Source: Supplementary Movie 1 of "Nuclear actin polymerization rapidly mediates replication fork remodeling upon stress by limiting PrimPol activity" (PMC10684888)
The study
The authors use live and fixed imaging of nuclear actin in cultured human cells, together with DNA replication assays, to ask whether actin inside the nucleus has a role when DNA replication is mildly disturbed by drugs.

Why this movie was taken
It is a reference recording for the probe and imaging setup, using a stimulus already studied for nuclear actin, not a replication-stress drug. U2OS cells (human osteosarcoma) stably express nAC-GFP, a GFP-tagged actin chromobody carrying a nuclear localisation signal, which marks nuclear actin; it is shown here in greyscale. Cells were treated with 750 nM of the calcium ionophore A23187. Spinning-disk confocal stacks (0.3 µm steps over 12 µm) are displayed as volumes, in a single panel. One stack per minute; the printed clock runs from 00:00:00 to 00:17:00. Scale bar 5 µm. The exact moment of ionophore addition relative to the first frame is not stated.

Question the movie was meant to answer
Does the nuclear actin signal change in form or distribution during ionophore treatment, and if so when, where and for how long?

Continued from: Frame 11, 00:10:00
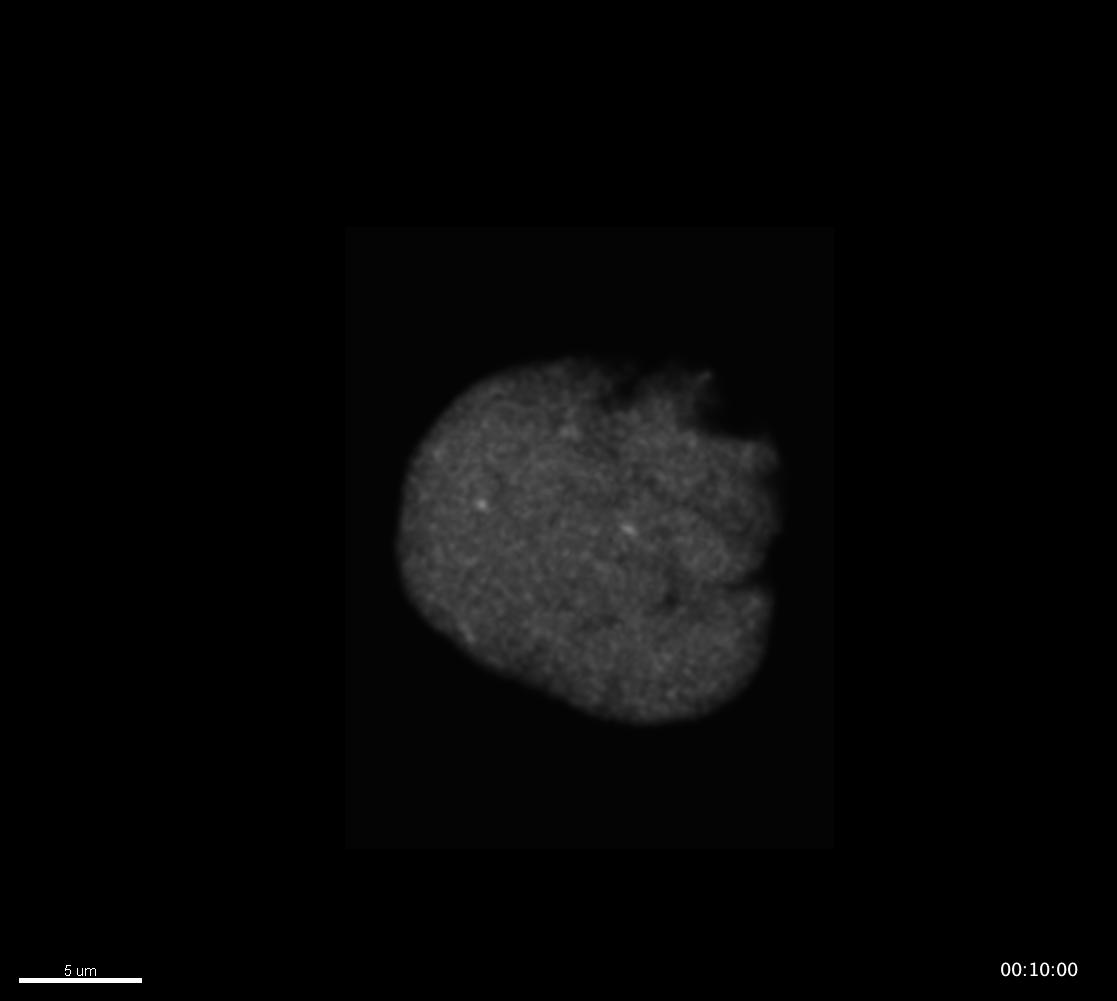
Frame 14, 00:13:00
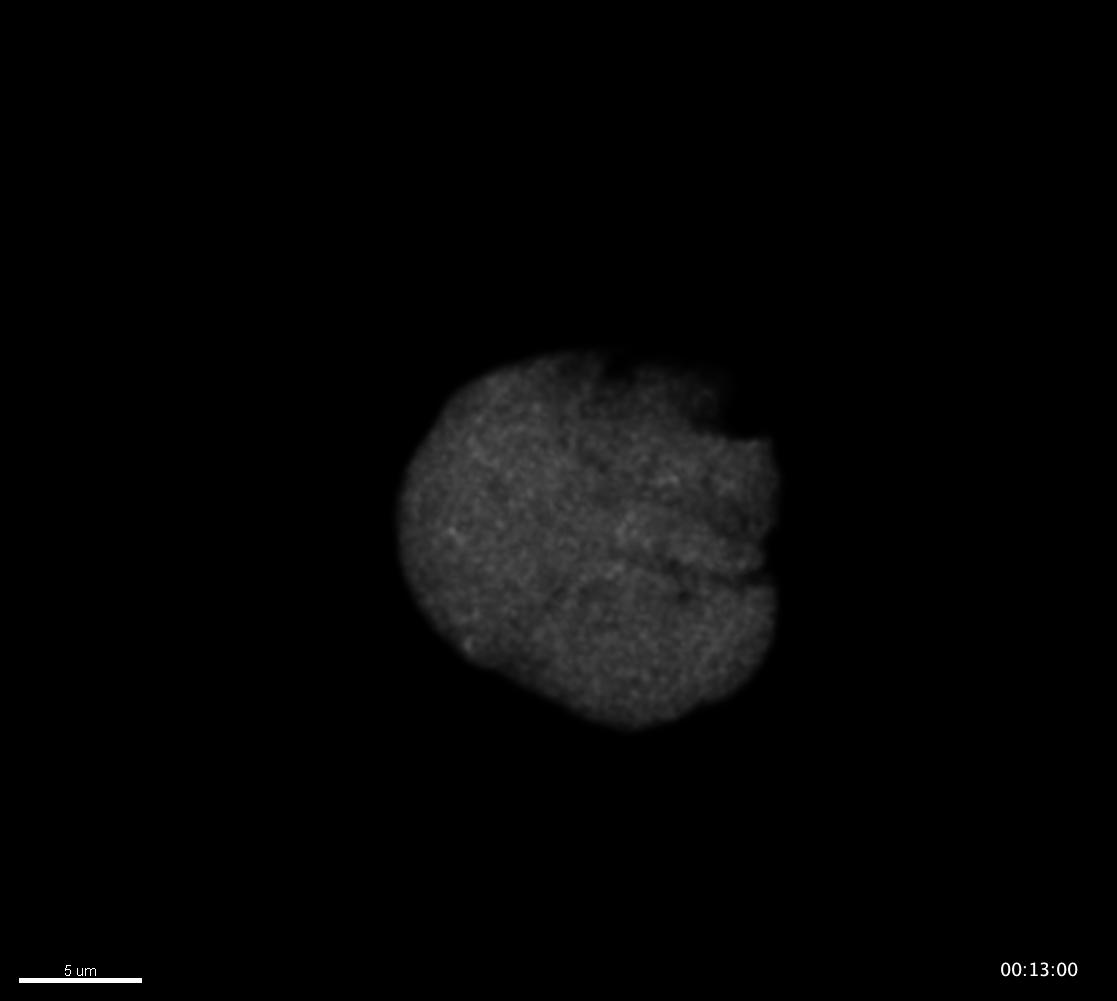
Nuclear actin remains essentially unpolymerised for a further three minutes, so the single burst of assembly has not recurred; whether the nucleus could respond again is untested here. Small foci still come and go: the isolated dot near one side at 00:10:00 is gone a minute later, when two foci mark the nuclear edge, and by 00:12:00 one brighter focus lies just inside that edge before fading. Such turnover suits brief, local filament nucleation, although objects this small could also be probe clusters moving between stacks. The central focus is already indistinct by 00:11:00 and does not return by 00:13:00, as expected of a transient. One site at the nuclear periphery behaves differently: it holds a bright focus at 00:11:00, loses it by 00:12:00 and shows a weaker one within about 0.6 µm at 00:13:00.

The lateral cleft persists, with a dark groove now running several micrometres inward, probably a fold of the nuclear envelope that excludes the probe. Nuclear size barely changes, so the altered shape outlasts the actin network. The haze is slightly dimmer, but bleaching or display scaling could explain that without actin export.

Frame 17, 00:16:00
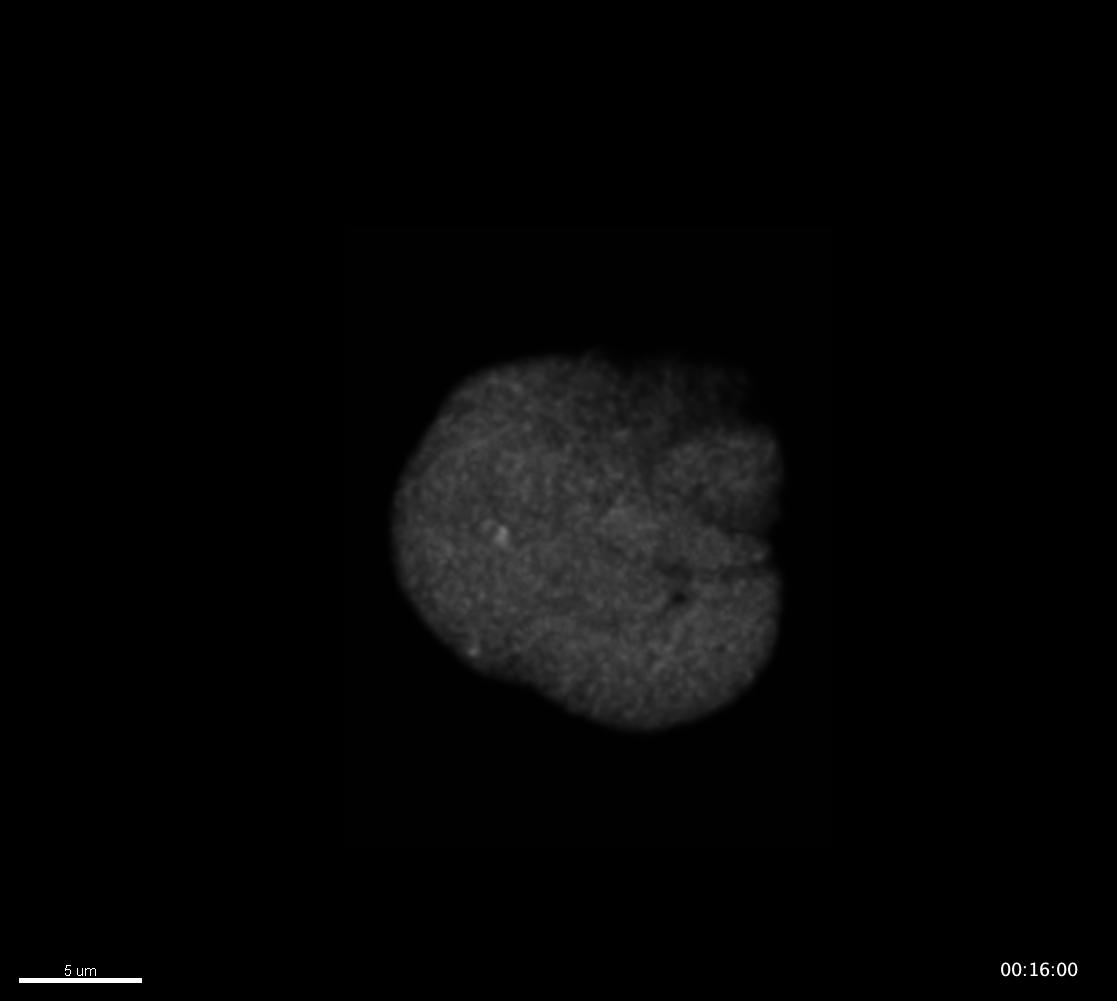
Nuclear actin stays in its post-burst state, with no second network roughly nine minutes after the first was dismantled. What remains is local turnover: small nAC-GFP foci appear in the nucleoplasm by 00:15:00, including a brief one near the centre. By 00:16:00 one of the others has probably grown into a brighter spot under 1 µm wide with a faint curved companion. The peripheral site is bright at 00:13:00, indistinct at 00:14:00 and 00:15:00 and bright again at 00:16:00, suggesting repeated nucleation at a favoured spot on the envelope, though a probe cluster shifting in depth would look similar. If these foci are filaments, the machinery still starts small ones, but they no longer spread, perhaps because formin activity is low and severing keeps pace.

The nuclear shape is relaxing in part. The outline has grown by about 5% since 00:13:00 and about 15% since 00:09:00, and the ragged indentation at one edge has partly filled with dim haze, so the contraction appears to be easing or the nucleus flattening. The groove keeps its position, and a dark pit about 0.6 µm wide beside it recurs in place, which fits a stable envelope infolding better than a transient gap in the haze. A similar pit stays in place in a replicating nucleus of this line in another movie of the paper not described as ionophore-treated, so the pit need not be part of the response.

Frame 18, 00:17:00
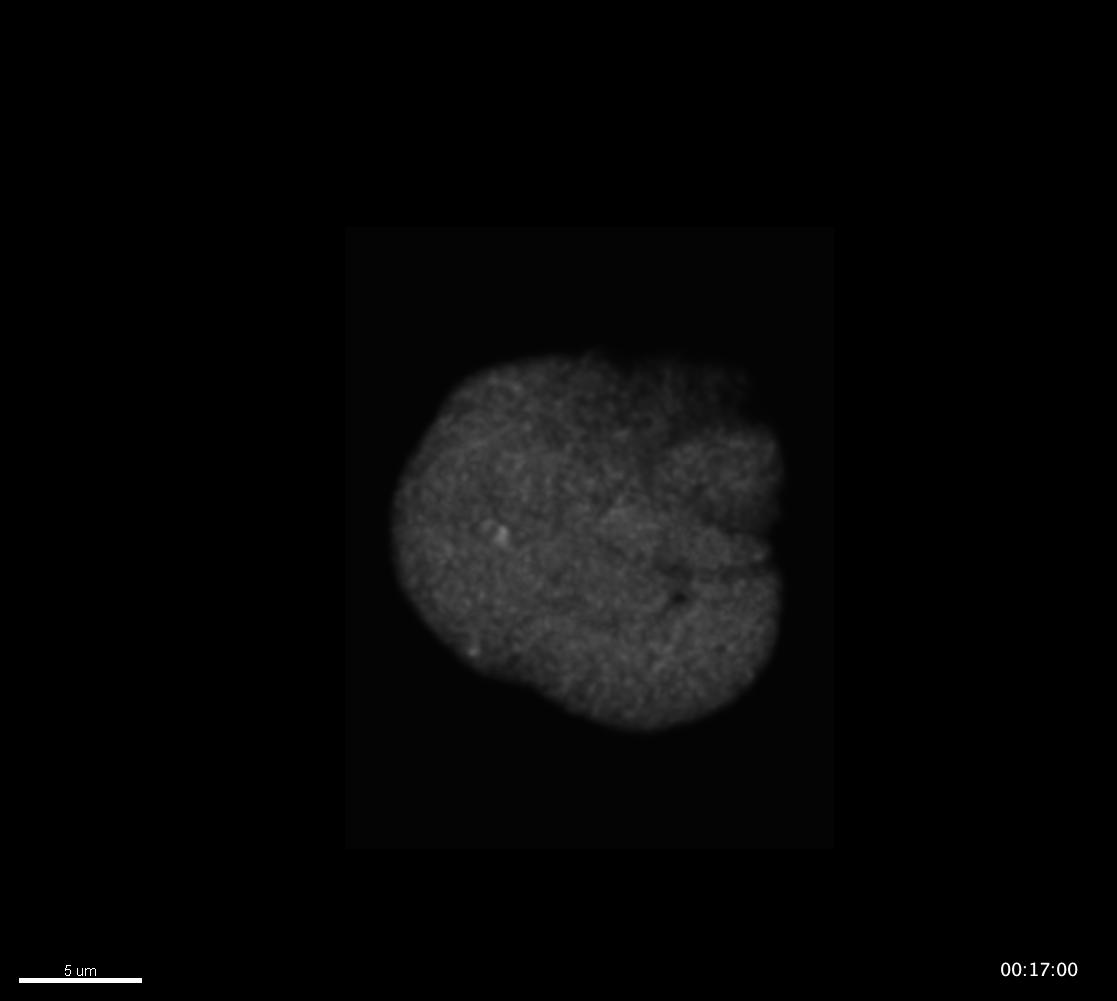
Nuclear actin shows no measurable change here, but this minute probably adds no new evidence. The nAC-GFP haze matches the 00:16:00 view down to its finest grain, along with both foci, the groove and the pit. Diffusing probe and detector noise should reshuffle that grain between stacks, so the last time point is probably a repeat of the previous stack with a slightly raised display level. The foci therefore cannot be called stable for a minute, and their lifetimes remain unknown.

The response is best read up to 00:16:00. Nuclear actin polymerised in one burst, with a network clear by 00:02:00 to 00:03:00, running through the nucleoplasm and along the periphery, and largely dismantled by 00:07:00. No second network followed for about nine minutes. A self-limiting calcium signal acting through formin, then severing, would explain this, but neither was imaged. With one nucleus and no untreated control, the movie alone cannot prove the ionophore caused it.

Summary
Nuclear actin is normally held mostly unpolymerised, and in other cells a calcium rise can trigger brief assembly through the formin INF2. At 00:00:00 this nucleus shows nAC-GFP haze with brighter bodies, probably nucleoli, but no fibres. A patchy meshwork appears by 00:01:00, distinct strands by 00:02:00 and a dense network through the nucleoplasm and along the periphery by 00:03:00, skirting rounded spaces. The network rearranges at 00:04:00 with little loss of extent, loses about a third of its visible length by 00:05:00, is mostly dots, short rods and a few faint longer strands by 00:06:00, and is almost gone by 00:07:00. Loss this fast exceeds spontaneous disassembly and suggests severing, or cofilin-assisted loss from filament ends. Only small, transient foci follow, with no second network by 00:16:00; 00:17:00 appears to repeat that stack. Meanwhile the nucleus contracts and rounds early, becomes lobed and grooved, and only partly re-expands after the network has gone. Calcium, INF2 and cofilin were not imaged, so this mechanism is inferred. Shifting display levels prevent measurement of filament amount.

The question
The movie answers the descriptive question clearly. The nuclear actin signal changes from haze (00:00:00) to a filament network, tentative at 00:01:00, clear at 00:02:00 and extensive at 00:03:00 to 00:04:00. It occupies the nucleoplasm and nuclear periphery but largely avoids rounded spaces. Disassembly is evident at 00:05:00 and nearly complete at 00:07:00, giving about five minutes of visible network, somewhat longer than the one to four minutes reported for A23187 in NIH3T3 cells (PMC6872576, PMC11549082). The haze state persists to 00:16:00, with scattered foci. Whether the ionophore caused this is only partly answered: the timing fits, but the movie has one nucleus, no untreated control and no stated addition time, so latency cannot be measured.

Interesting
First, the nucleus shortens from about 21 to 15 µm by 00:03:00, losing about a third of its projected area, then regains about 15% between 00:09:00 and 00:16:00 while staying folded and roughly a fifth smaller than at first. Two extranuclear bodies apparently move inward with the early change, so cell rounding or cytoplasmic contraction may be responsible. I am confident of the smaller outline, not of volume loss; calibrated volumes, a lamin marker and myosin inhibition would test this.

Second, the bent, probe-rich bodies disappear and do not return, and the rounded filament-free spaces match their shape poorly. In a replicating nucleus of the same line, in a movie not described as ionophore-treated, similar bodies stay visible for 14 minutes, so their loss is not an inevitable result of imaging. Nucleoli may have reorganised or lost bound probe, or the spaces may be something else. Confidence is low; co-imaging fibrillarin or nucleophosmin, with an NLS-GFP control, would help.

Third, a focus recurs within about 0.6 µm at one peripheral site at 00:11:00, 00:13:00 and 00:16:00, with gaps between, perhaps a favoured nucleation site. Confidence is low, because a drifting probe cluster could look similar. Faster imaging, latrunculin and INF2 depletion would distinguish these.

